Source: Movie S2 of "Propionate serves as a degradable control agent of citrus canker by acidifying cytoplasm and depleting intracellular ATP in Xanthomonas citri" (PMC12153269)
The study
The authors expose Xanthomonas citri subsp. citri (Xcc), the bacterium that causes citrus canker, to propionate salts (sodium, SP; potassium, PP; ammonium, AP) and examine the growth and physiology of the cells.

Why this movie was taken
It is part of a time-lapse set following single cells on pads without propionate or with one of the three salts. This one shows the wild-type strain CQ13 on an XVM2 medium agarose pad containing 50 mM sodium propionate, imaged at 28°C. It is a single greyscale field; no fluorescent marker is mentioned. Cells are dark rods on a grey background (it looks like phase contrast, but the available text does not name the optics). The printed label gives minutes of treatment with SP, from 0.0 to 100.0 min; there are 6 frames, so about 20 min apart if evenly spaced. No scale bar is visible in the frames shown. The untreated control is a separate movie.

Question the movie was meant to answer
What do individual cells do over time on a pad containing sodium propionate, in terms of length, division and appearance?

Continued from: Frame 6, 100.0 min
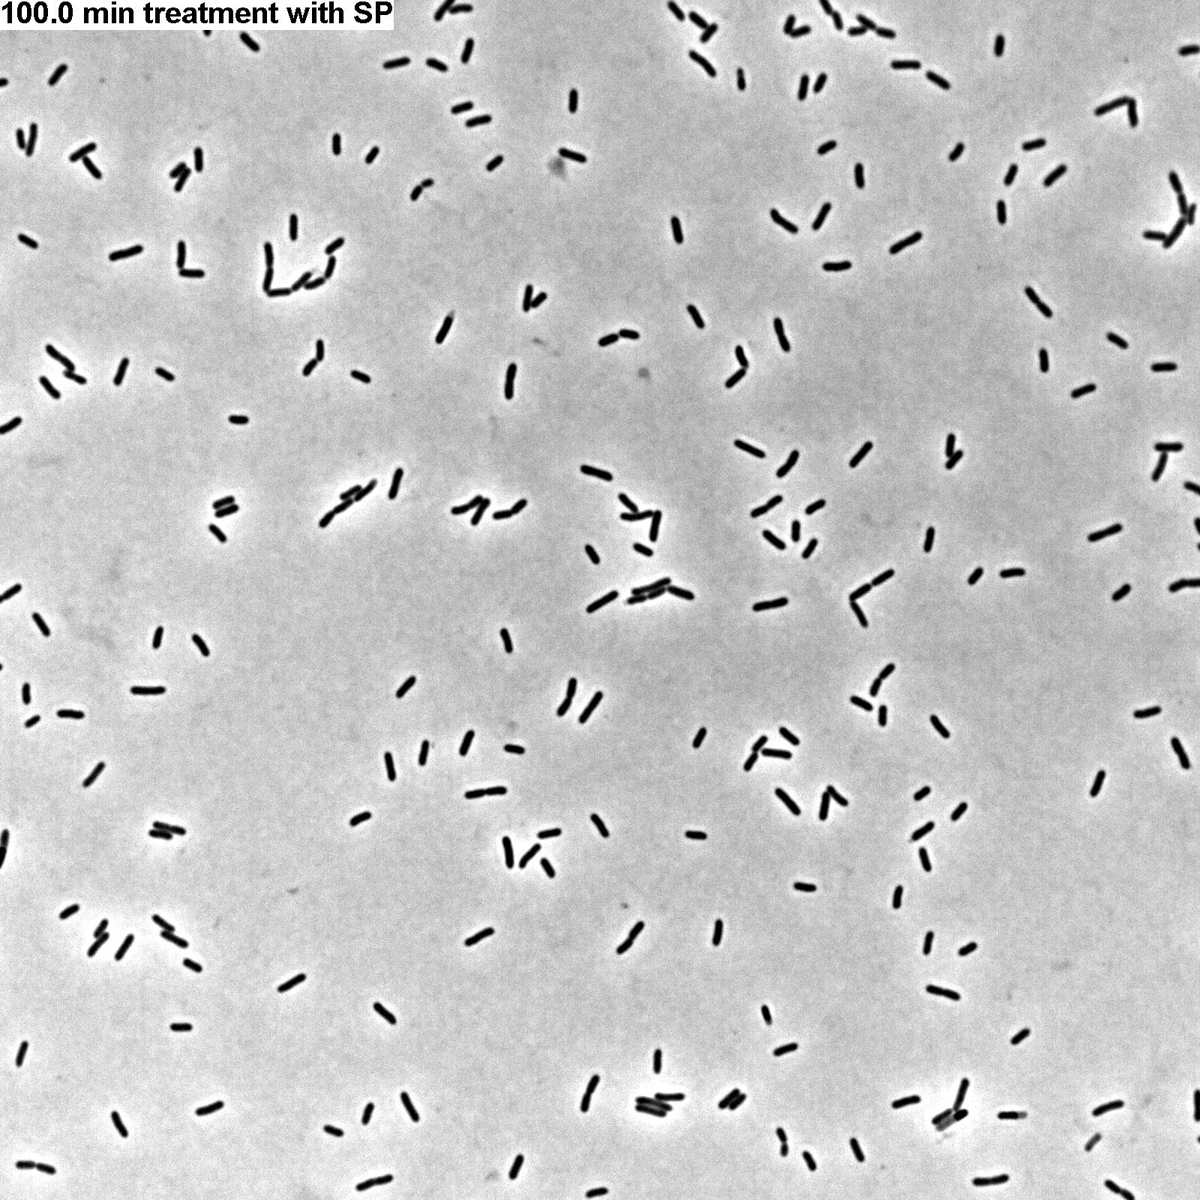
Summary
*Xanthomonas citri* normally elongates by adding new envelope, then constricts and divides at midcell. At 0 min, this unsynchronised population includes short rods, long rods, constricted cells and angled pairs, and a few rods with a pale pole. From 20 to 100 min on 50 mM sodium propionate, rods of all these classes keep the same length, with a median change of about 1% over the whole movie, and no cell clearly completes division. Even a four-hour doubling should have added about a third. The cells therefore come to a near-complete halt in both elongation and division, without filamentation, swelling or lysis. In a few cells the cytoplasm visibly retracts from the envelope, and in some it refills. In other bacteria, propionic acid lowers internal pH and leaves its anion to accumulate, while propionyl-CoA inhibits central enzymes such as pyruvate dehydrogenase (PMC12671195). Such a broad energy or biosynthetic limit probably explains the joint arrest, but the movie measures none of these steps.

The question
On the propionate pad, individual cells stay nearly constant in length, none clearly divides, and most remain dark, intact-looking rods. Comparing 0 with 100 min shows this best; 20, 60 and 80 min show that the stall is early and sustained. In the authors' untreated movie, cells grow from the first interval, divide repeatedly and cover about 1.6 times their starting area by 100 min, so a simple pad lag does not explain the arrest. Cells on 20 mM potassium or 5 mM ammonium propionate are equally static in the companion movies. Sodium is therefore not needed, and osmolarity alone is an unlikely cause, which points to propionate as the shared factor, although no matched non-propionate salt is shown. Treated rods are already about a fifth shorter than untreated ones at the labelled start, if the magnification is the same, so the populations may differ in history or have responded earlier. The movies do not show whether the cells are alive or can recover.

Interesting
Constricted cells stop alongside short and long rods, so the block probably acts on energy or biosynthesis rather than on one division protein. I am confident of the joint halt, less so of its cause. Fluorescent D-amino acids, FtsZ-GFP and ATP or pH reporters would test it.

A few cells show pale gaps that open or close while the outline stays put. A gap at an off-centre constriction widens to 60 min and is gone by 80 min; a short rod's pale pole refills at the same time; one long rod loses cytoplasm from one pole from 60 to 100 min; and an edge-cut rod develops a lasting pale band by 40 min. Similar reversible clearing occurs in a few cells on the potassium and ammonium salts. The gaps resemble the plasmolysis bays described in *E. coli* after hyperosmotic shock (PMC8418109), so they are probably local retraction of the cytoplasm and not septa. Loss of turgor, solute leakage or pad drying could drive it. Separate inner-membrane and wall labels, with a permeability dye, would distinguish these.

One short rod in a loose cluster tilts at 80 min and returns by 100 min, while nearly all other cells stay put. Passive rocking is likely, and weak motility is possible. Fast imaging of wild-type and flagellum-deficient cells would separate these.

